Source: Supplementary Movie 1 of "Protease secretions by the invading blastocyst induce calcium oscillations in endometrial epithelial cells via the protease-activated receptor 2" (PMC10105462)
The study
The authors ask how the cells lining the uterus detect proteases released by an embryo about to implant, using calcium imaging and gene expression in mouse and human endometrial cells and in excised mouse uterus.

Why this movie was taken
It tests intact tissue rather than cultured cells. A piece of uterus from a non-pregnant mouse, 8-12 weeks old, was cut open lengthwise and held with its inner lining facing the objective. The calcium sensor GCaMP3 (green, brighter when calcium rises) is present in tissues that express the progesterone receptor, including the uterine epithelium. If the match is right, the tissue is incubated with the serine protease trypsin. Spinning-disk microscope, 10x air objective; single panel. Images were aligned to correct for tissue movement, which probably explains black borders. Frame interval and scale are not given.

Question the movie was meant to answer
What does calcium do in the intact uterine lining when trypsin is present?

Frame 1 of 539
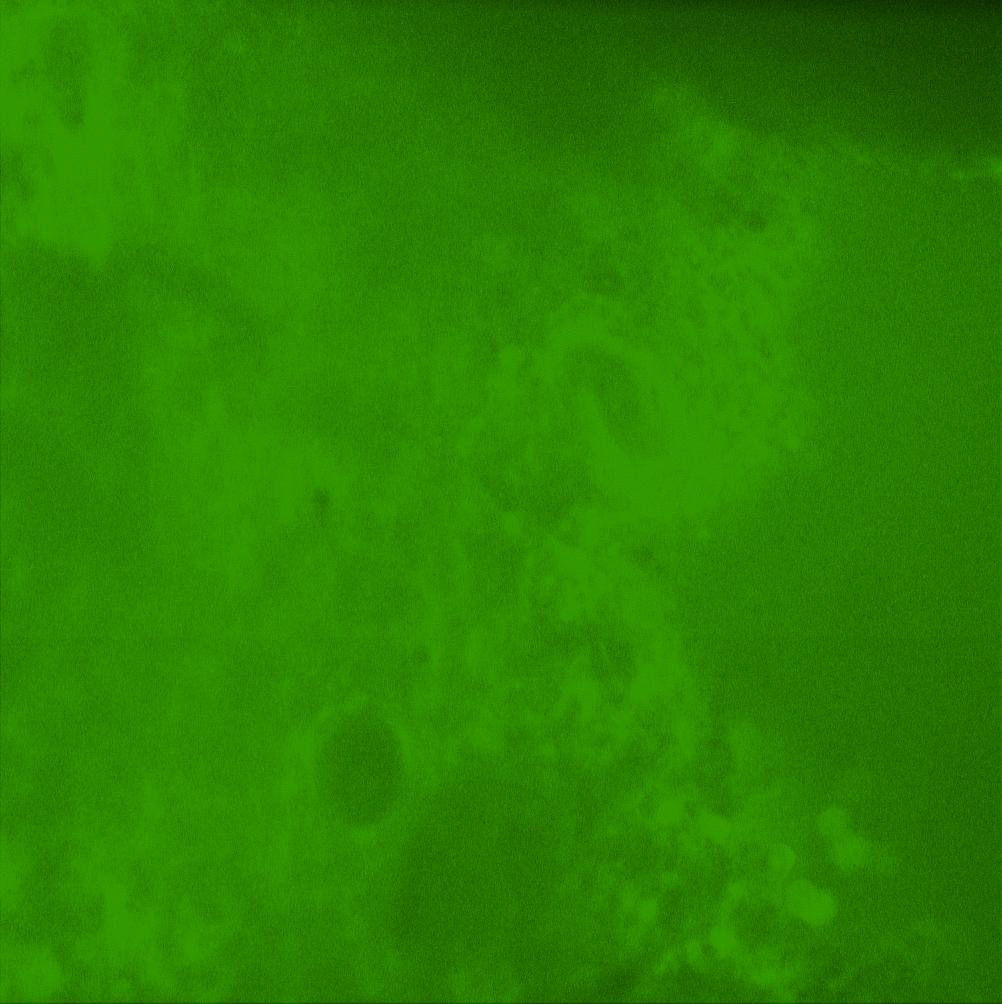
The tissue is the inner lining of a mouse uterus: a single sheet of luminal epithelium, dipping into tubular glands, over stroma and, deeper, smooth muscle. Because GCaMP3 follows progesterone receptor expression, stroma and muscle may add signal beneath the epithelium. These epithelial cells normally keep cytosolic calcium low by pumping it out of the cell and into the endoplasmic reticulum. In cultured human uterine epithelial cells, trypsin acts through PAR2: a first transient of stored calcium is followed in most cells by oscillations that need store-operated entry, and some primary cells fire irregularly before any trypsin [PMC8381647]. The experiment asks whether intact lining reads a protease this way, as it might read an implanting embryo.

At this moment the lining gives a diffuse, washed-out GCaMP3 signal in which single cells barely stand out, so neither resting nor active calcium can be judged, nor when trypsin arrived. Brighter areas follow the folded surface, so they may reflect tissue thickness, focus or sensor amount more than calcium. The dark oval pits with brighter rims are probably gland openings or crypts ringed by epithelium. Rounded bright bodies along the ragged margin may be loosened or injured cells, which often hold high calcium.

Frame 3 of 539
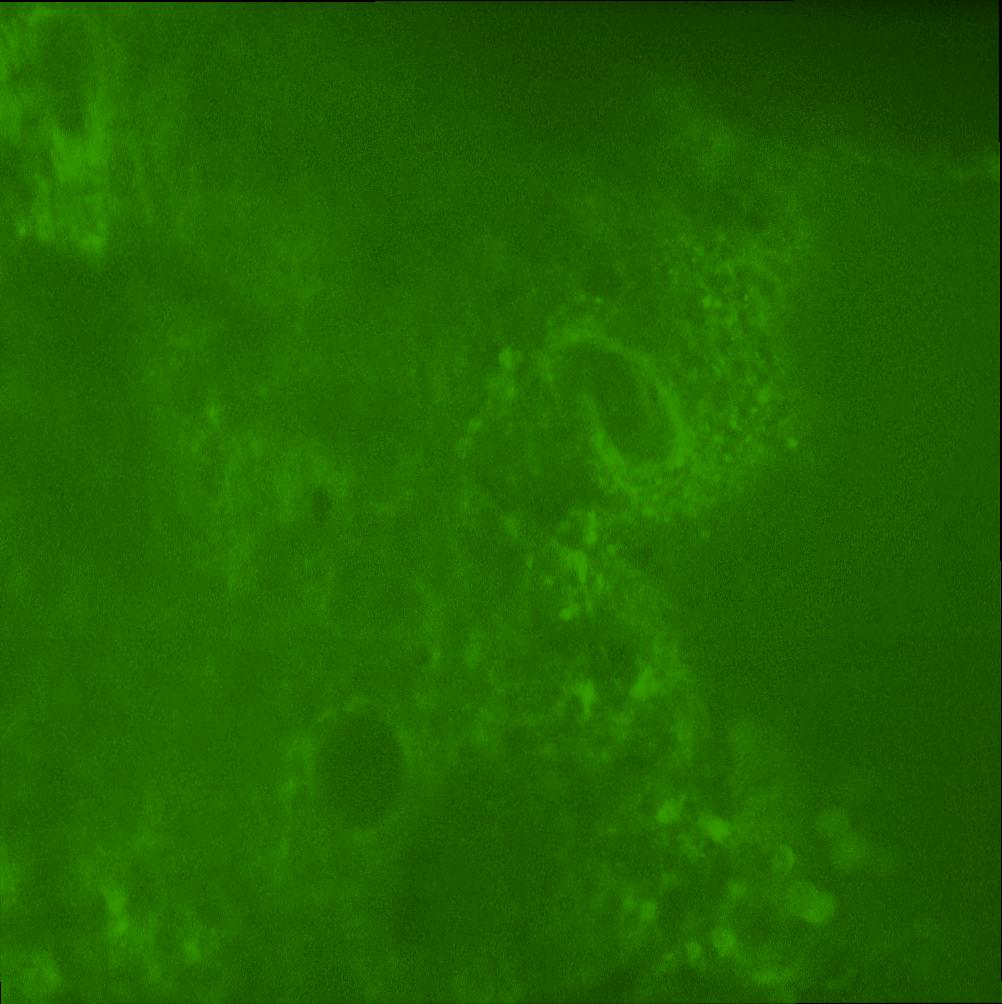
The lining shows no clear calcium response yet. The overall GCaMP3 signal falls by about 15% in one frame and another 10% in the next. Because the space beyond the tissue edge dims at least as much, the drop is more likely a change in illumination, bleaching or focus than epithelial cells all clearing calcium together.

With the haze reduced, the tissue proves to be uneven. Small bright cells or cell clusters dot the fold beside the larger oval pit and the ragged margin, and most hold their places and relative brightness across the last two frames. They probably carry more sensor, sit closer to focus or maintain higher resting calcium; none is seen to switch on. A continuous band of signal surrounds the oval lumen, which supports reading it as a gland or crypt walled by epithelium. These later frames make a better baseline than the first.

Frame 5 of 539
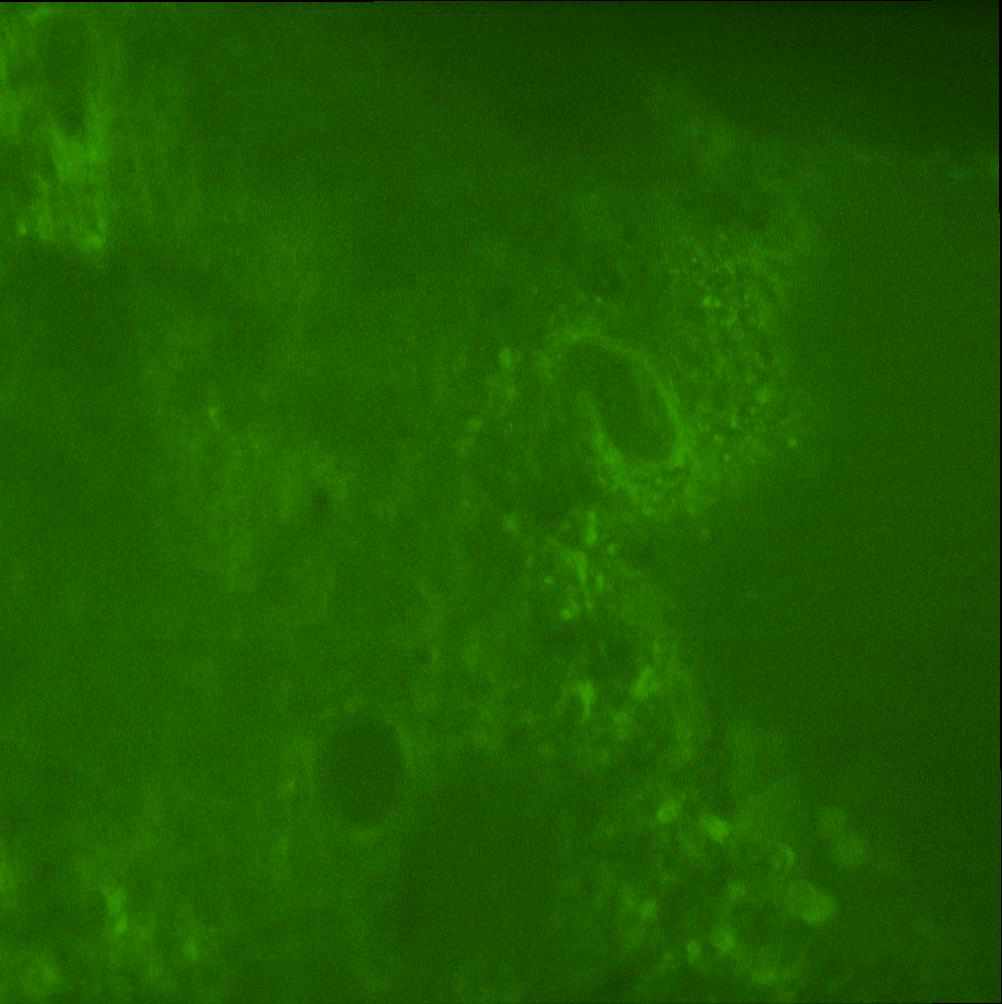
The lining still shows no calcium response. The same small cells beside the large oval pit, and the same clusters along the fold below it, stay bright from frame to frame, and none rises and falls or passes a signal to its neighbours. GCaMP3 dims slightly further across the tissue and the space beyond it together, again pointing to bleaching or illumination rather than calcium clearance. Some cells beside the pit look crisper while a few on its other side fade, most likely because the tissue shifts slightly through focus.

Cells that keep their brightness this way are probably rich in sensor or resting at higher calcium, rather than caught mid-transient. If trypsin is already present, receptor cleavage has not yet produced a visible release of stored calcium. With the frame interval and time of addition unknown, this could equally be a baseline or the delay while the protease reaches the cells.

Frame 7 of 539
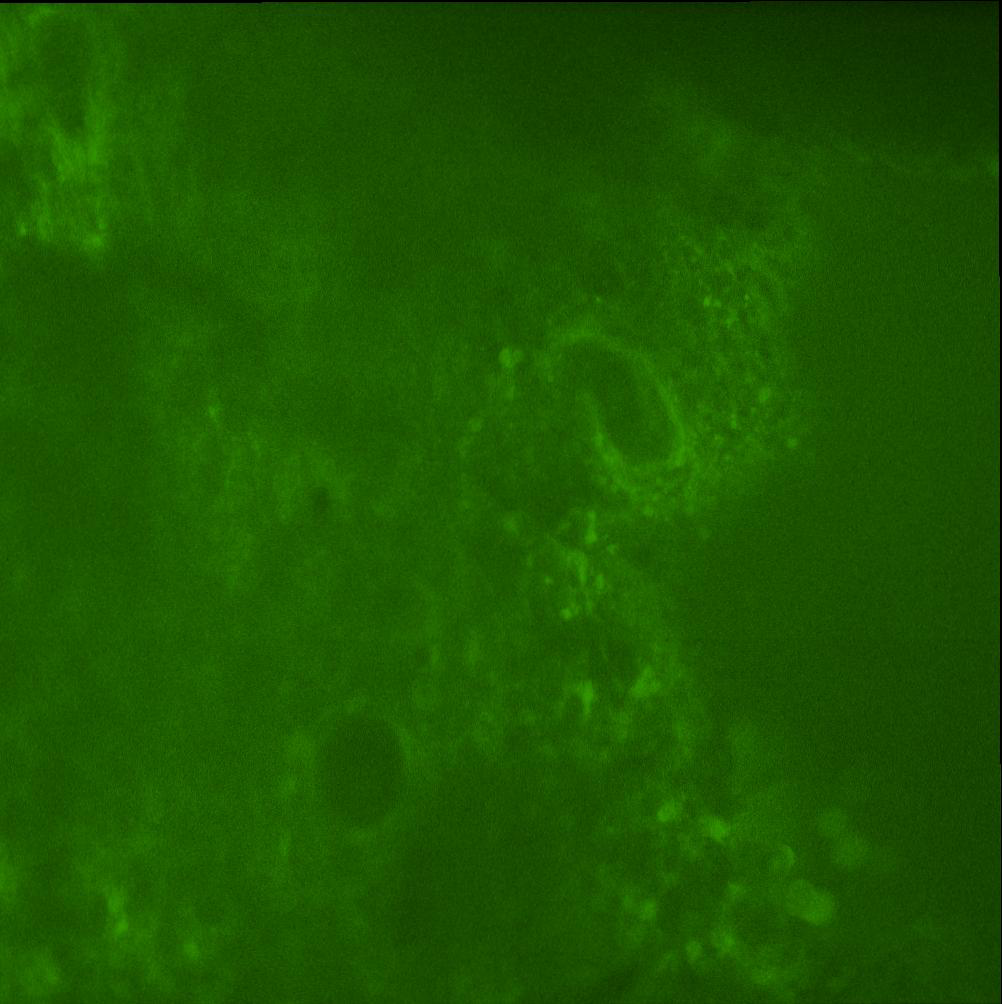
The lining shows no coordinated calcium response: the cell clusters around the large oval gland or crypt and along the fold below it keep their pattern, and no rise spreads between neighbours. GCaMP3 again dims slightly in tissue and surrounding bath alike, so that shared fall does not report calcium.

One small cell or cell pair on the inner side of that gland, away from the tissue margin, becomes rounder and more distinct, while a small cell in the fold just below the gland dims. The gland wall between them keeps its sharpness over the same frames, so a shift in focal plane does not easily explain two cells changing in opposite directions. A small calcium rise in one and clearance in the other is plausible: release from stores brightens a single cell, and pumps returning calcium to the endoplasmic reticulum and out of the cell dim it. Both changes are small and only partly seen, so they are a first hint of cell-by-cell activity rather than proof of it.

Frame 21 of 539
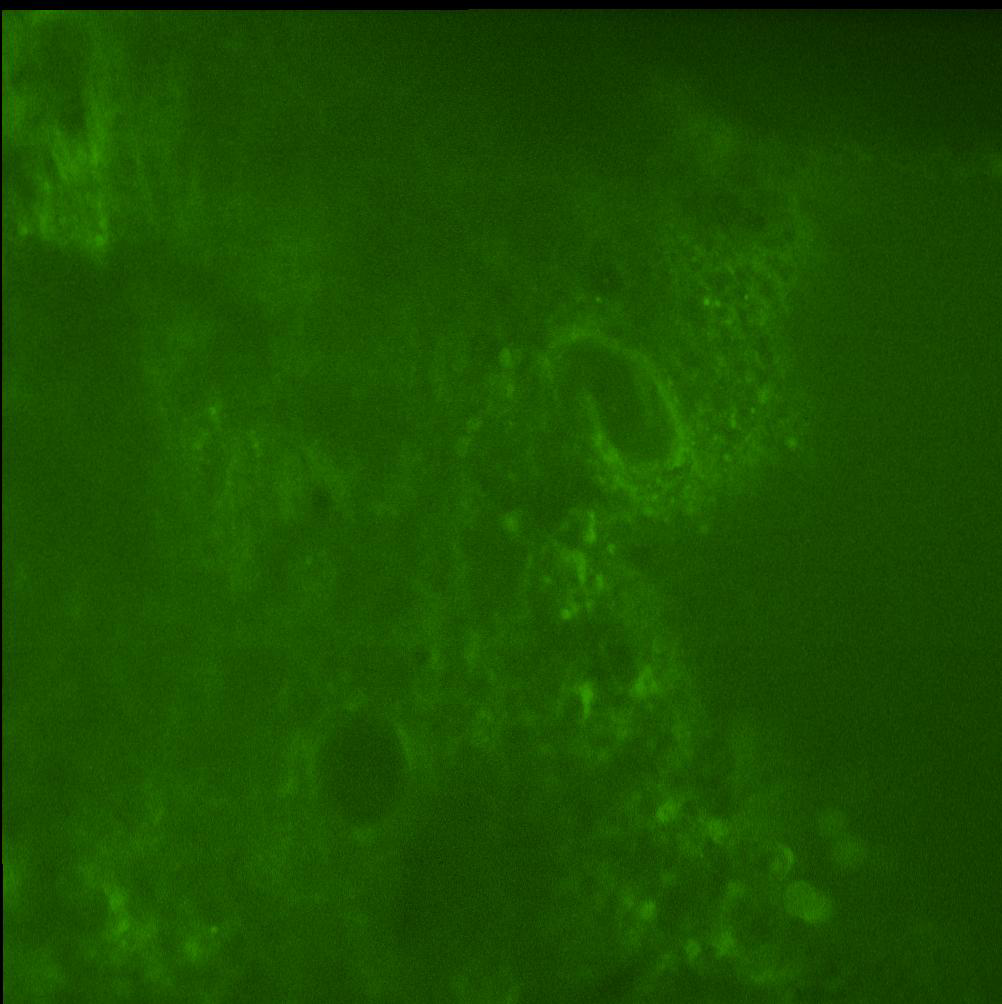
Single cells now give the first clear calcium transients, with no coordinated response around them. The small cell in the fold just below the large gland nearly doubles its GCaMP3 contrast within two to three frames, peaks at 19 and is already falling by 21. An elongated cell in the bright cluster on that fold rises and falls around frame 16. The cell or cell pair on the gland's inner side, brighter at frame 7, has sunk by about a third at 18, so it too completes a small rise and loss.

These cells change at different moments while the gland wall beside them keeps its brightness and sharpness, which fits release from stores followed by pumping and argues against focus. No rise spreads to neighbours, so each cell appears to act on its own. In cultured human uterine epithelium trypsin triggers such rises, but some primary cells also fire before it [PMC8381647], so the trigger is open.

The alignment correction has also grown, so the tissue is moving under the objective, probably through settling or weak smooth muscle contraction. A rounded cell at the lower margin becomes better outlined, which this drift can explain.

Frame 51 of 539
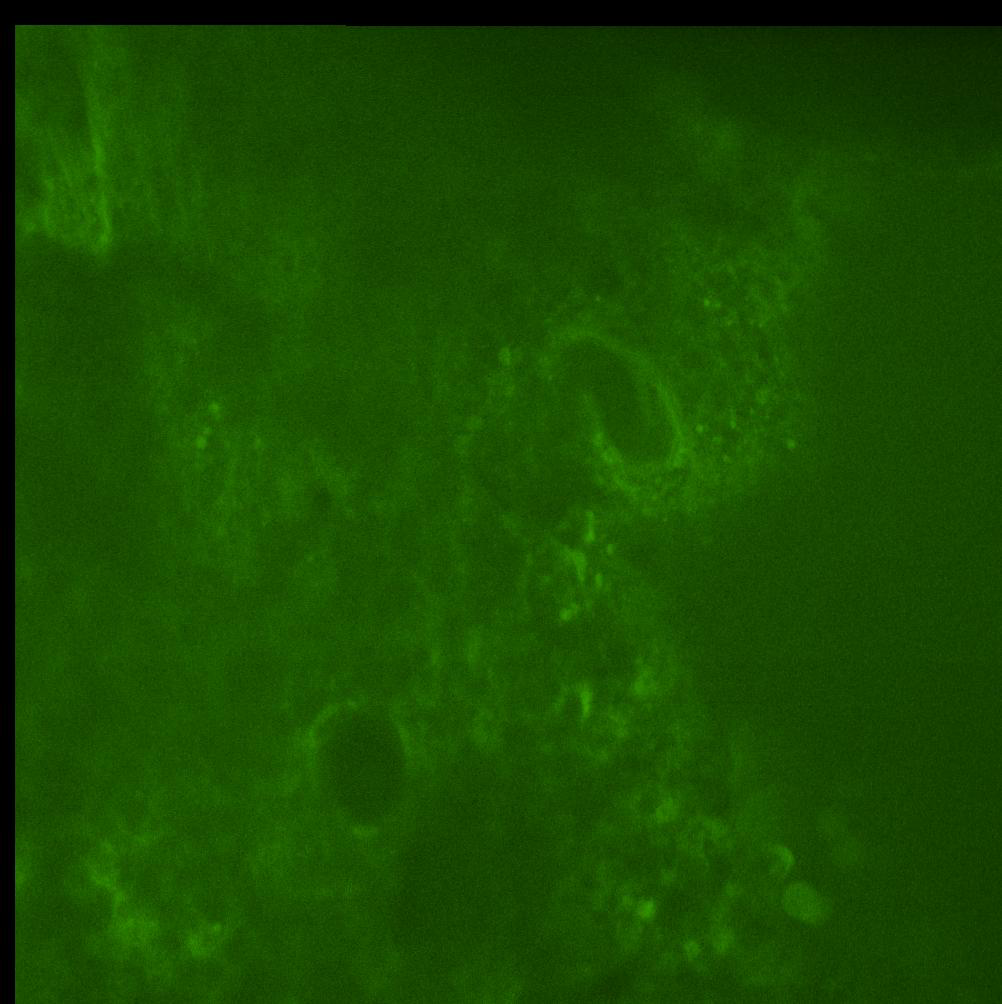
Scattered cells across the lining now fire repeatedly, some thirty brief GCaMP3 rises in this interval, still without a coordinated response. The fold cell below the large gland fires again at 37, its second transient about 18 frames after the last, and the round cell on the gland's inner side brightens again at 28-29. A patch beside the pinhole opening in mid-tissue flashes at 39, a hazy cell at the margin at 37, and a cell in the lower margin cluster stays high from about 30 to 44 while the round cell touching it does not follow.

The smaller pit's wall also takes part. An arched segment of its rim, on the side away from the margin, switches on at 44 and is still bright at 51, and a segment at the pit's end farther from the large gland rises from about 42. Their abrupt onset, within a few frames while the opening itself keeps its outline, fits calcium rising in cells that wrap the pit better than drift.

Durations range from a few frames to about fourteen, and onsets are staggered, so each cell seems to release and clear calcium on its own timing. Slow drift continues: the streaked far-side tissue resolves into strands and a loosened round body at the margin fades.

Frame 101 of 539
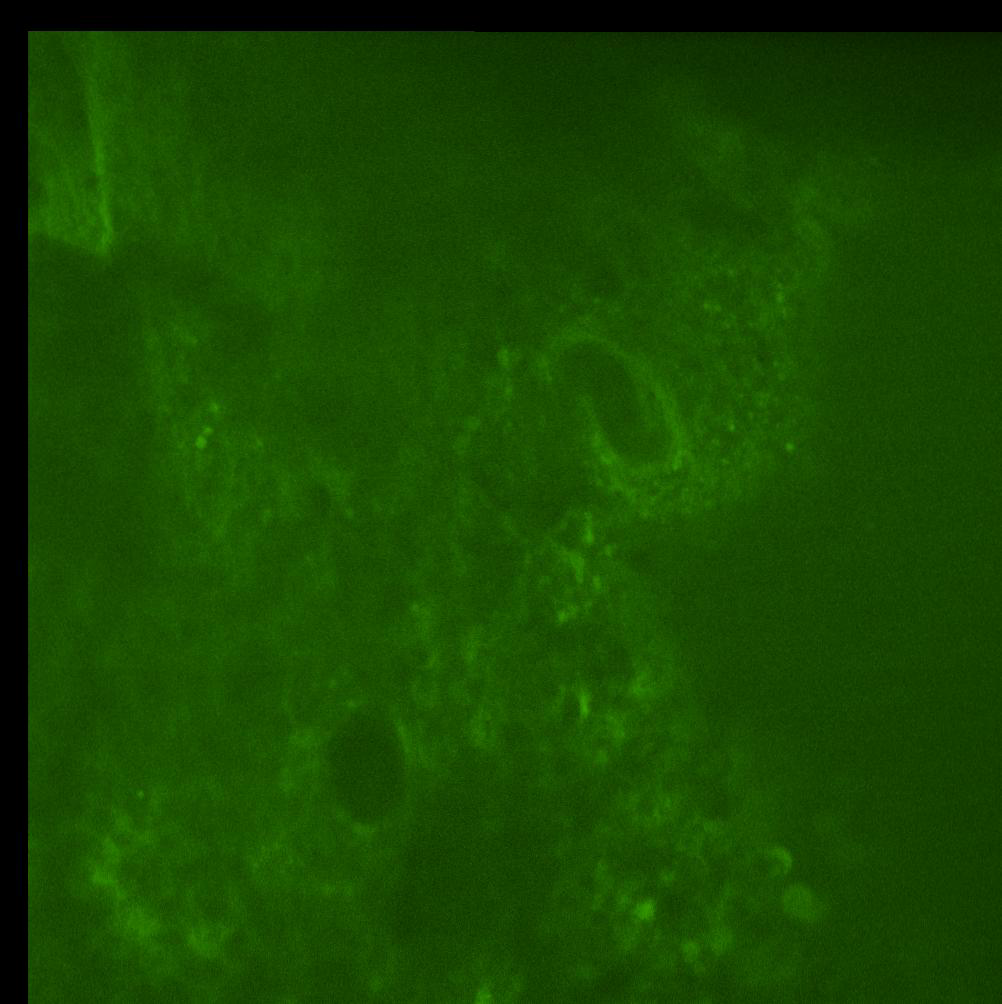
Scattered calcium firing continues, and one cell or tight group gives the strongest transient so far. It lies at the upper edge of the bright cluster beyond the smaller pit, away from the tissue margin. Its GCaMP3 signal jumps about 40% within three frames near 84, stays high until the mid-90s and is gone by 101, while the cluster just below barely changes. A fast rise, short plateau and loss with neighbours steady fits release from stores followed by pumping, and is hard to explain by focus.

It has company. A hazy cell at the tissue margin fires at 68, a cell flanking the smaller pit at 73, and the fold cell below the large gland again near 61 and 77. The arched rim of the smaller pit loses its signal by about 58 and brightens weakly again at 73, so that stretch of wall probably had a true calcium rise, cleared it and repeated it. At the field's lower edge another spot switches on at 91 and is still high at 101.

Onsets are scattered in time and nothing sweeps the field. The large gland's wall shows no comparable flash. The smaller opening narrows by nearly a tenth, from drift or local muscle tone.

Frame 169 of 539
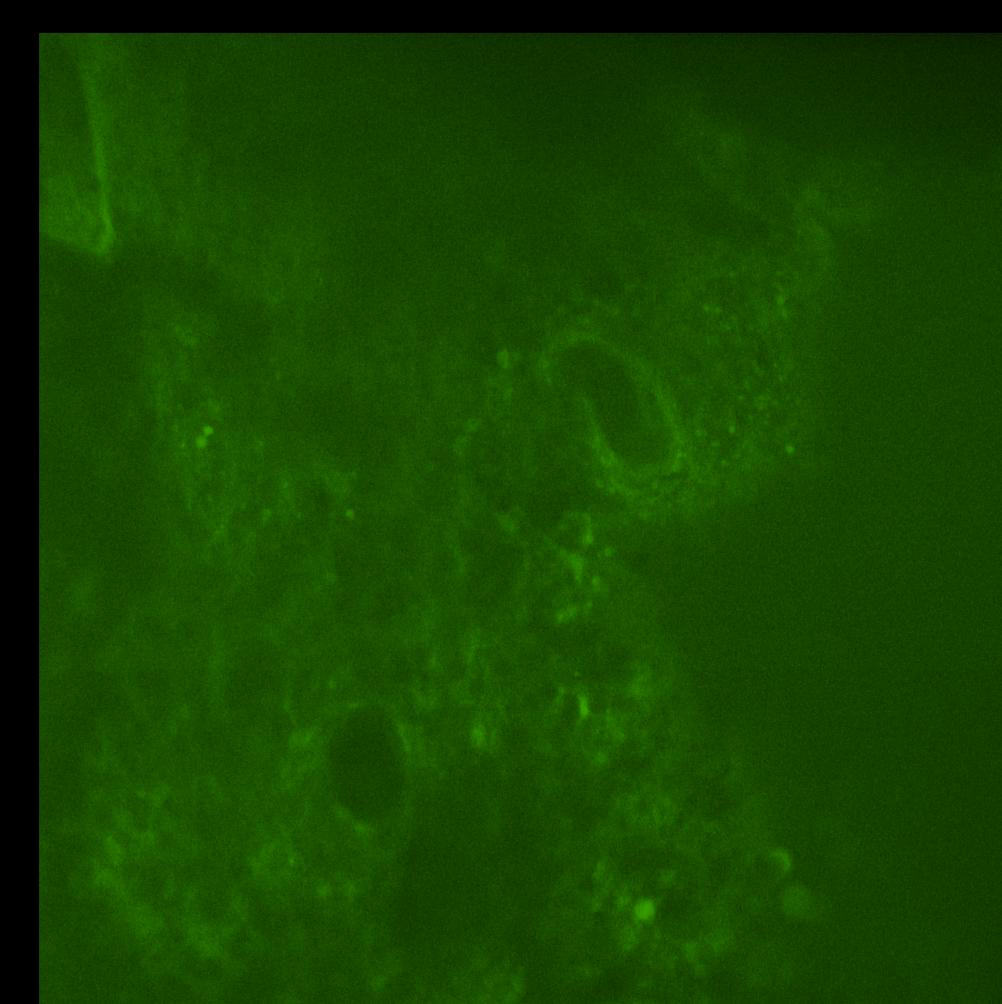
Calcium transients keep appearing cell by cell. The brightest is in a cell or tight group flanking the smaller pit on the side away from the margin: GCaMP3 jumps about 30% near frame 108, falls by half by 118 and is lost by 135, while adjacent tissue holds steady. A neighbouring spot in the same flank fires at 127, after the first has decayed. A cell in the dim hollow between that pit and the margin rises from 112 to 123, and one in the mid-tissue mesh around 101. The spot at the field's lower edge falls by half at 104, completing its transient.

The smaller pit's wall is active too: the segment at its end farther from the large gland brightens from about 132 to 146 and fades, with the opening's outline unchanged. In the thick lower wall of the large gland one small spot switches on between 121 and 122 and fades over some thirty frames; the rest of that wall stays steady.

The fold cell fires again near 109 and 152, so some cells repeat while others fire once. Scattered onsets suggest that cells release and clear stored calcium largely independently. Whether trypsin triggers this or it is spontaneous cannot be told, nor whether every firing cell is epithelial.

